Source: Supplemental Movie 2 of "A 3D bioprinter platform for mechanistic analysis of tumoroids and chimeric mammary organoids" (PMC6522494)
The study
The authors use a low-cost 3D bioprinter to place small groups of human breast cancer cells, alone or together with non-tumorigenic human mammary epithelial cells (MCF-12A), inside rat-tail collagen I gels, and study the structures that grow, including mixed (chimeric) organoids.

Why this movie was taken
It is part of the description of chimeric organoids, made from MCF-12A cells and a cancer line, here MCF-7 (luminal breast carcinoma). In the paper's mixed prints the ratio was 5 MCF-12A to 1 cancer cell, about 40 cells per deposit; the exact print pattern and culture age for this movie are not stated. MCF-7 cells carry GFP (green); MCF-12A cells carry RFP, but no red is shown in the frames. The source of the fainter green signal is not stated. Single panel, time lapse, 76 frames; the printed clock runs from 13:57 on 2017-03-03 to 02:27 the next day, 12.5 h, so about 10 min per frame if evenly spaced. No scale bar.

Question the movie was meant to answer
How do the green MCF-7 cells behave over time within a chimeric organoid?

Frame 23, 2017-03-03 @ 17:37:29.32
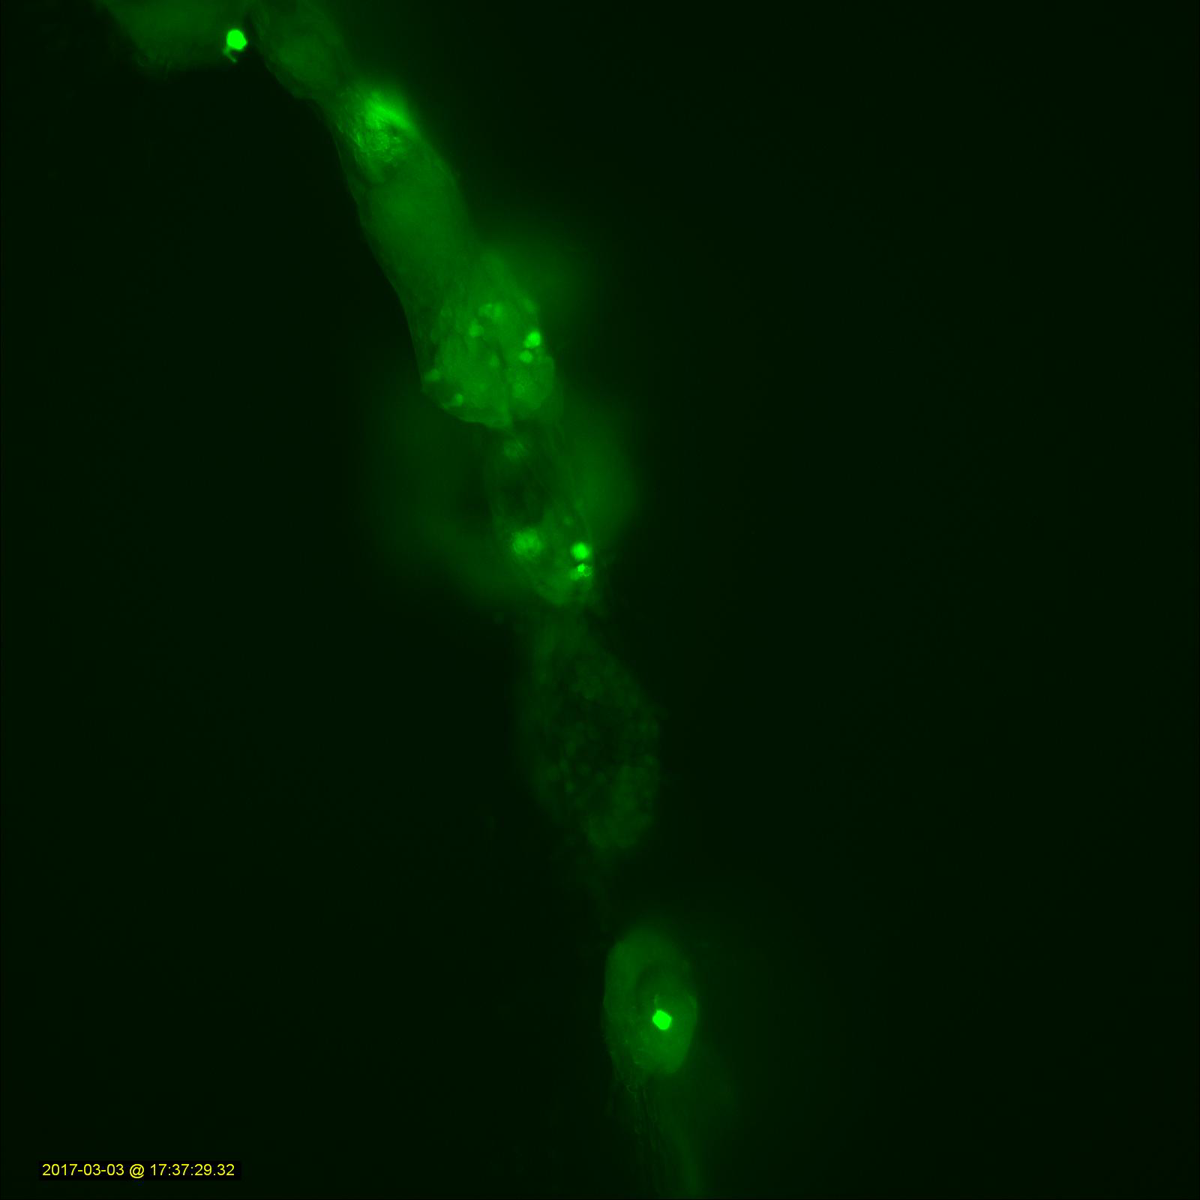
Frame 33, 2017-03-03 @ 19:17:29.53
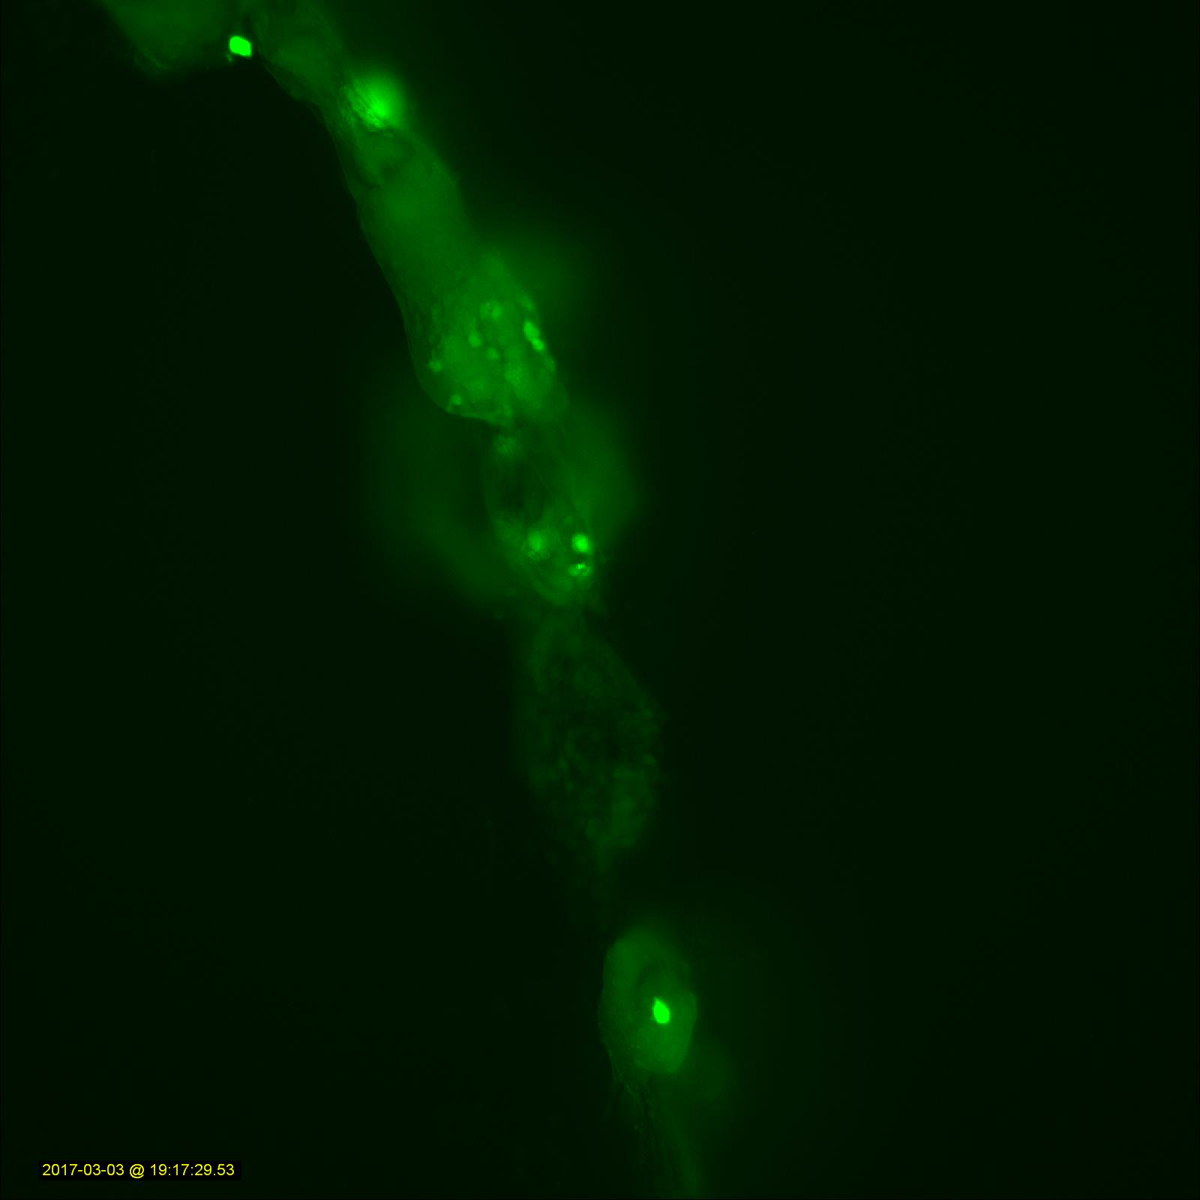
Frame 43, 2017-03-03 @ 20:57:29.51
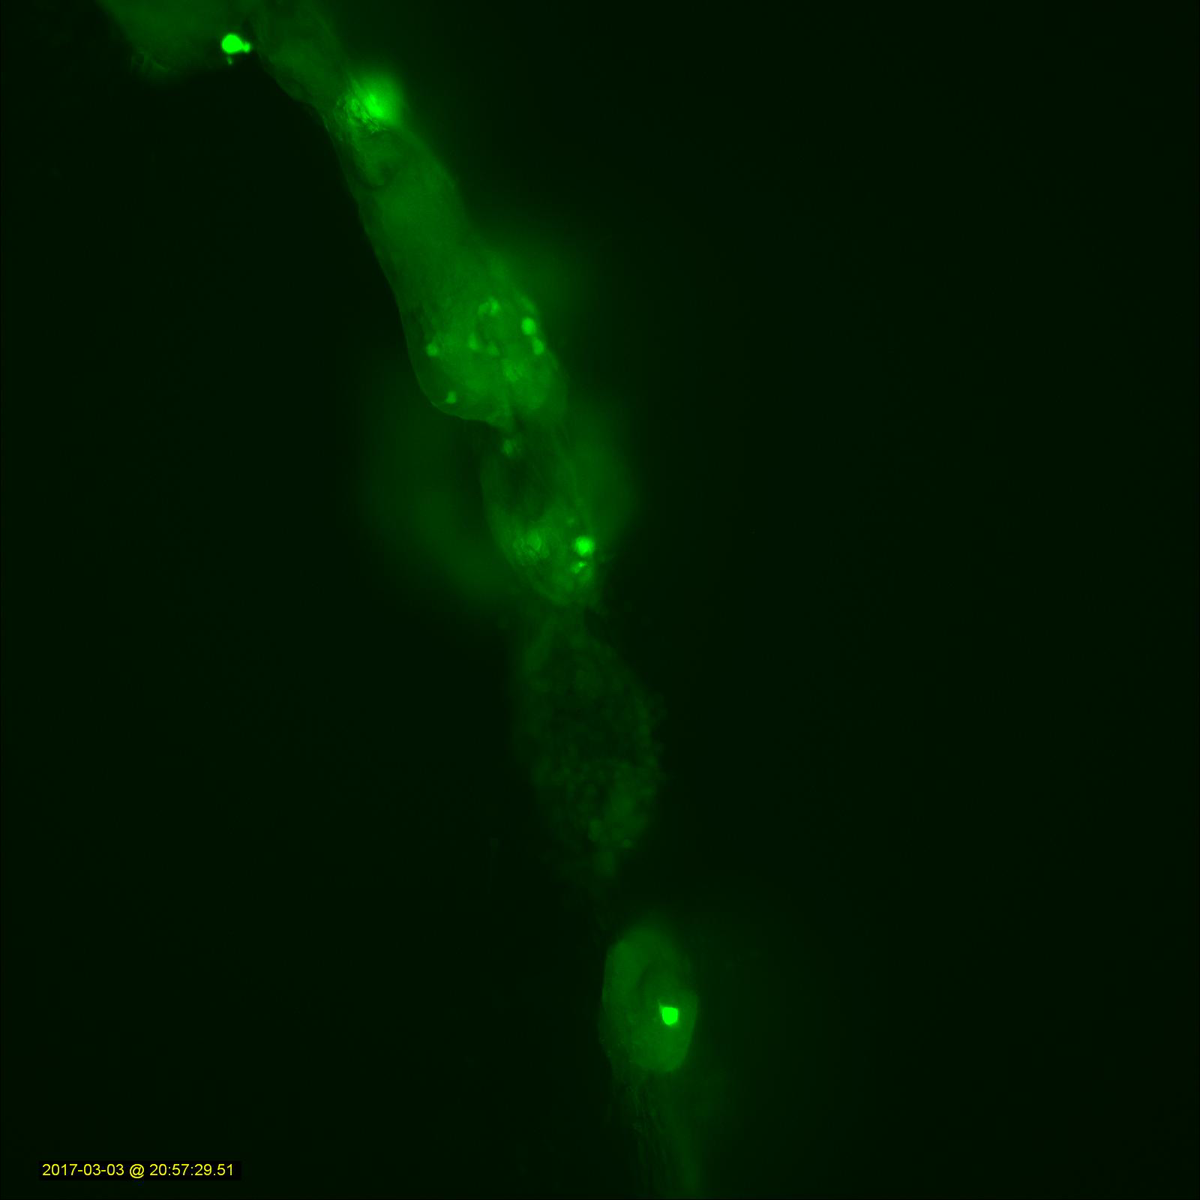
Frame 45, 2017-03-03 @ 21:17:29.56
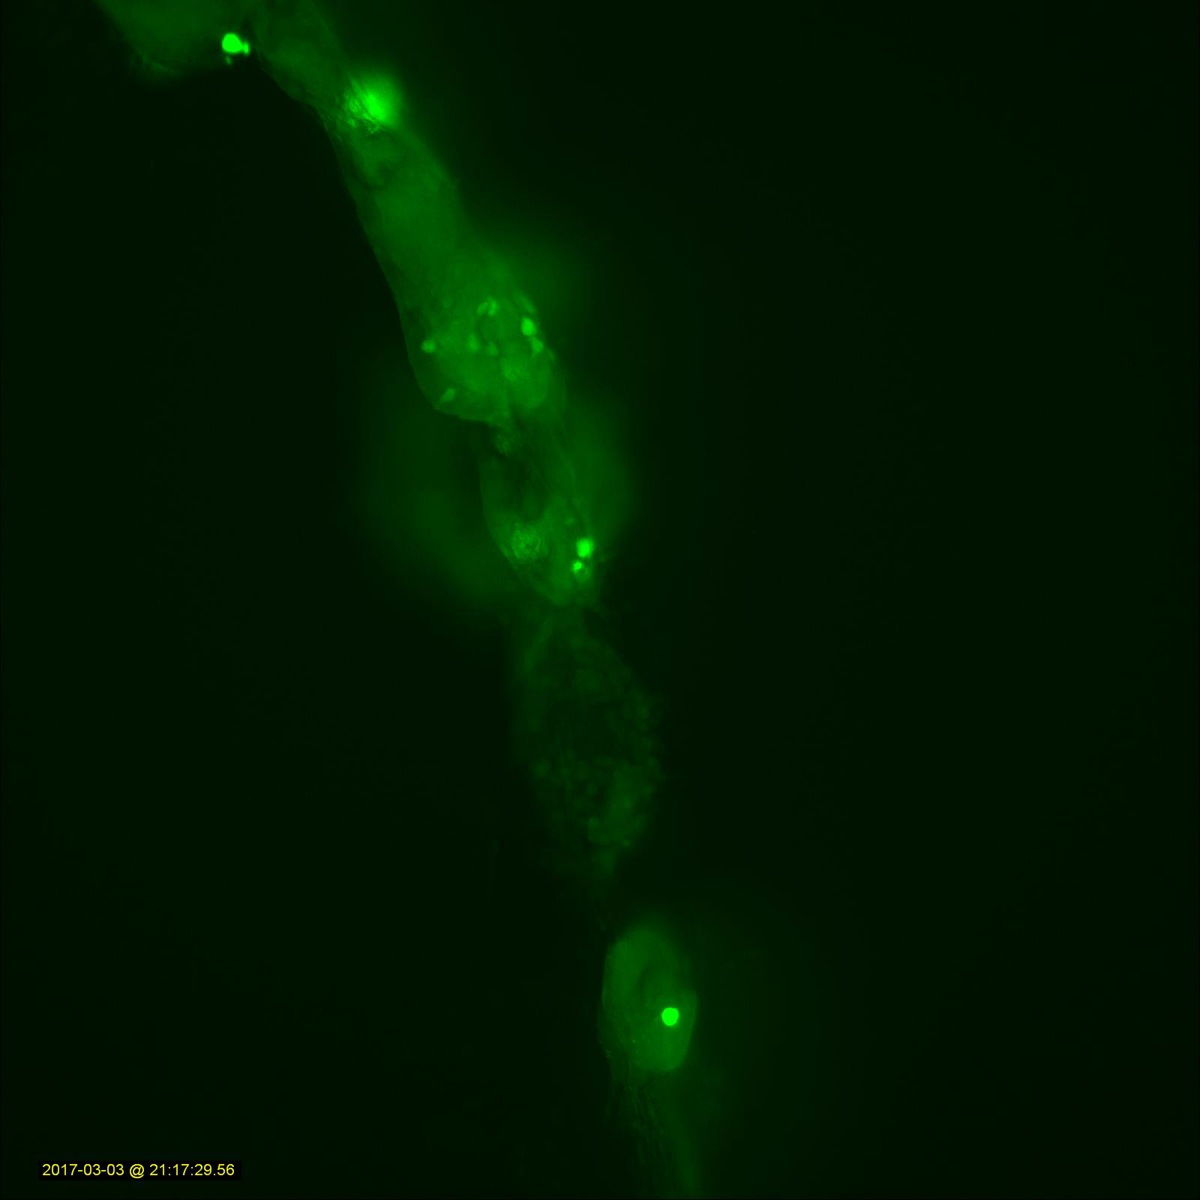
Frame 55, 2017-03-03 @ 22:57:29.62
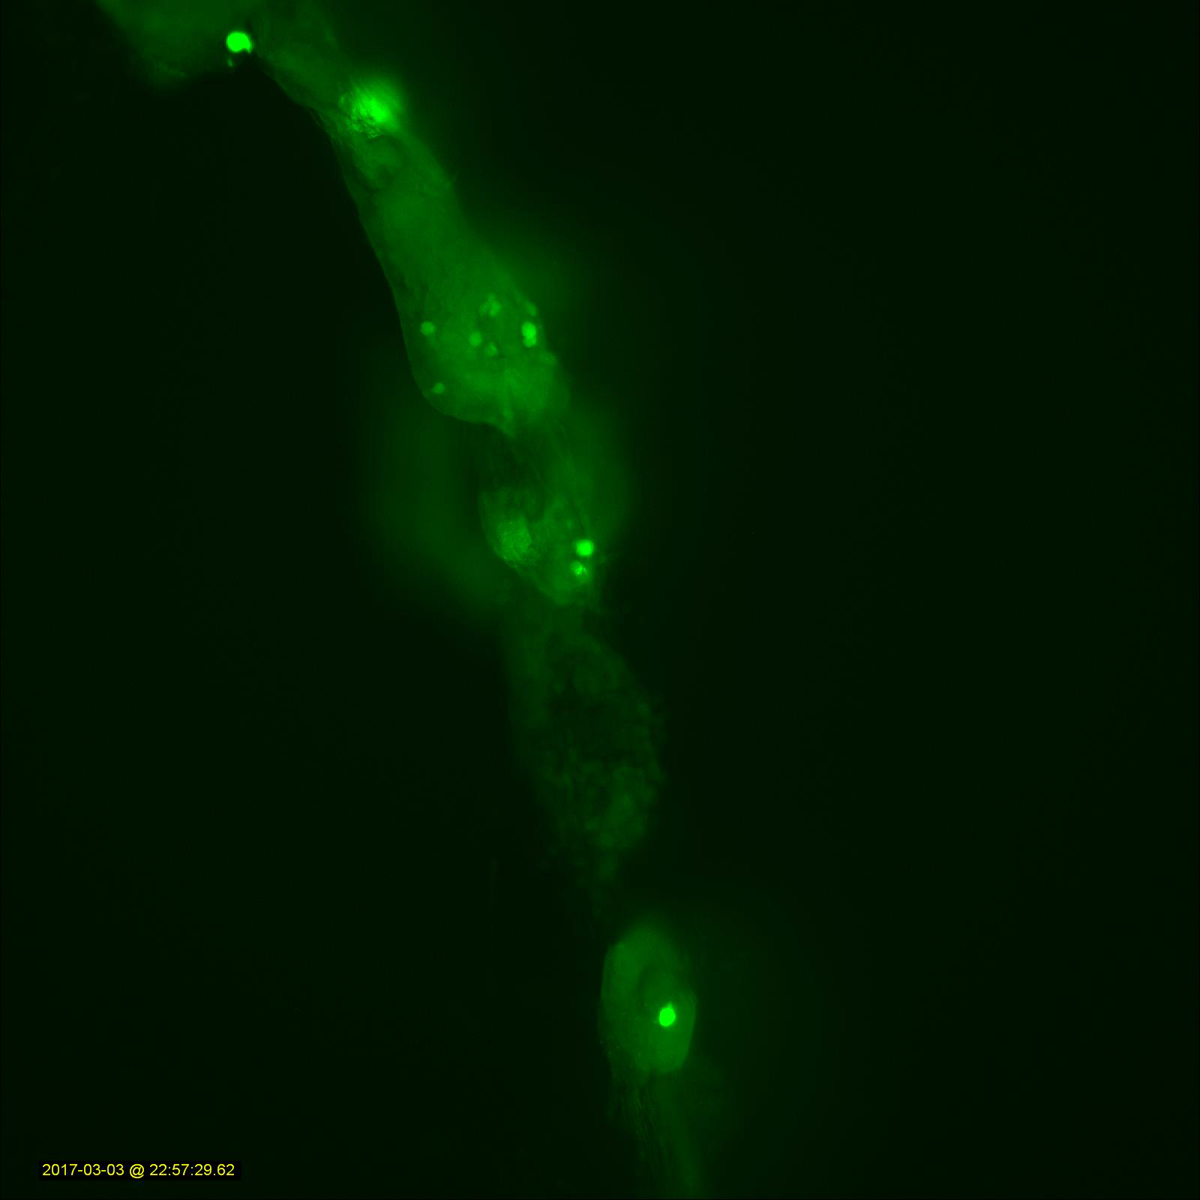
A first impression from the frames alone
Two MCF-7 foci climb the same flank one after the other, like a slow relay. Frames: the upper focus starts climbing at about frames 20-22 and nearly stalls from about frame 61. The lower one hardly moves until about frame 48, then follows much the same course until about frame 75. Their gap first widens several-fold, then narrows again. Drift or rigid rotation would keep the gap constant. Inference: either a flow spreads down the flank, or the second cell follows a path opened by the first. The stall where the body narrows could be a mechanical barrier or the limit of a vortex. Follow-the-leader movement is known in other collectives, but whether a few carcinoma cells do it inside a mammary epithelial host is open.

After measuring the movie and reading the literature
Two bright cells climb in turn, cause open
Inside a small lump of mixed breast tissue, two bright, probably cancerous, cells moved up the same side about five and a half hours apart; for the second cell the fainter tissue beside it mostly moved the same way, for the first cell this could not be shown, so whether they are carried, crawl or follow is not settled.

The staggered climb is real, in one pair of cells in one movie. After drift correction the upper focus starts up the left flank at about frame 17 and the lower at about frame 50, 5.5 hours apart. Their gap grows from 18 to about 70 pixels and falls to 44. Their projected paths agree within about 3 pixels over y 375-355, but the movie ends before the lower cell repeats the upper half.

Why they climb is not settled. The key test, labelled neighbours in depth, cannot be run: there is only one green plane, and the faint texture may or may not be MCF-12A. The best available test was to follow that texture beside each masked focus. For the lower cell it moves up in 4 of 5 non-overlapping windows during the climb; the pooled median is -0.8 pixels per frame, against -0.2 during its wait and about zero for the same masks on a still body. Synthetic glare does not create this beside the cell. For the upper cell the test fails: only 3 of 7 windows go up, so its pooled median of -0.7 is not reliable. Behind both cells, and at 38 pixels inward, no upward motion was found, and individual control windows are sometimes wrong by more than 2 pixels per frame. Fixed windows show no clean wave passing down the flank.

So a local stream is supported for 1 of 2 cells. I put carrying by a stream at 40%, independent crawling at 35% and follow-the-leader at 15%. Rigid rotation and drift are unlikely given the changing gap and the nearly still neighbouring foci.

The lower cell also has a thin process to the edge of the body. Its contrast falls from 13 in frames 7-52 to 2 later, but it fades between about frames 52 and 62, with or after the start of the climb, and dips earlier without any climb. Release as a trigger is therefore untested and not favoured by timing. The stall of the upper cell is unexplained.

The other movie, of another cancer line, shows no ordered climb, though faint texture zigzags. The source paper says only that cancer cells 'actively migrate' within the organoids; Figs 3-5 and Supplemental Figure 1 plot no motion. Collective streaming in normal human mammary organoids is known (PMC10903482). What is left is a small new case: two probable carcinoma cells moving in turn inside such tissue.

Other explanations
(1) Each cell crawls on its own along the same boundary and neighbours are partly dragged or unrelated: 35%. For: foci are faster than the texture; texture beside U is inconsistent, 3 of 7; shape changes. Against: texture beside L moves with it in 4 of 5 windows. (2) Follow-the-leader on an opened path: 15%. For: paths agree within 3 px over y 375-355, 1 pair. Against: 5.5 h lag, no visible link, only the lower half of the path overlaps. Not directly testable here. (3) Rigid turn of the whole body in projection: under 5%. The gap changes fourfold and two other foci (tracks 5 and 6) hardly move vertically, within about 0.4 px/frame after frame 15. A shell turning at different depths is not excluded, about 5%. (4) Drift, focus or display artefact: under 2%. (5) Stall at a mechanical barrier or at meeting streams: neither shown; the outline runs smoothly there on a simple edge measure that often caught foci instead, and flow windows during the stall were unusable.

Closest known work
PMC10903482 (opened in passages), the nearest: human mammary organoids in collagen; optical flow shows collective back-and-forth motion along branches, clusters moving in opposite directions, reversals every 108 min on average, about 0.14 um/min, and rotating alveoli. Same: local streams along the long axis. Differs: normal cells only. What is left as new: two putative MCF-7 cells in a chimera climbing one flank 5.5 h apart, one of them beside co-moving texture. PMC8115695 (opened): same collective motion and collagen tension, no cancer cells. PMC6180647 (opened): same group's MCF-12A prints, migration between print sites, no cancer cells. PMC6522494 (source, opened). PMC10112963 (not opened): mammary cells slow near a bifurcation cleft. PMC6110746 (not opened): leader-follower mechanics in monolayers.

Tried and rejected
Dense optical flow could not separate host from foci. Fixed-grid masked PIV was noisy, static-body windows to 0.75 px/frame. Kymograph slope search had null outliers to about 2 px/frame and masks that did not match. Co-moving windows with matched masks and glare and flow controls looked good pooled, but non-overlapping windows upheld L only. I dropped my first claim that both cells ride the stream, and the claim that losing the process starts the climb. No micrometre scale, so speeds stay in pixels.

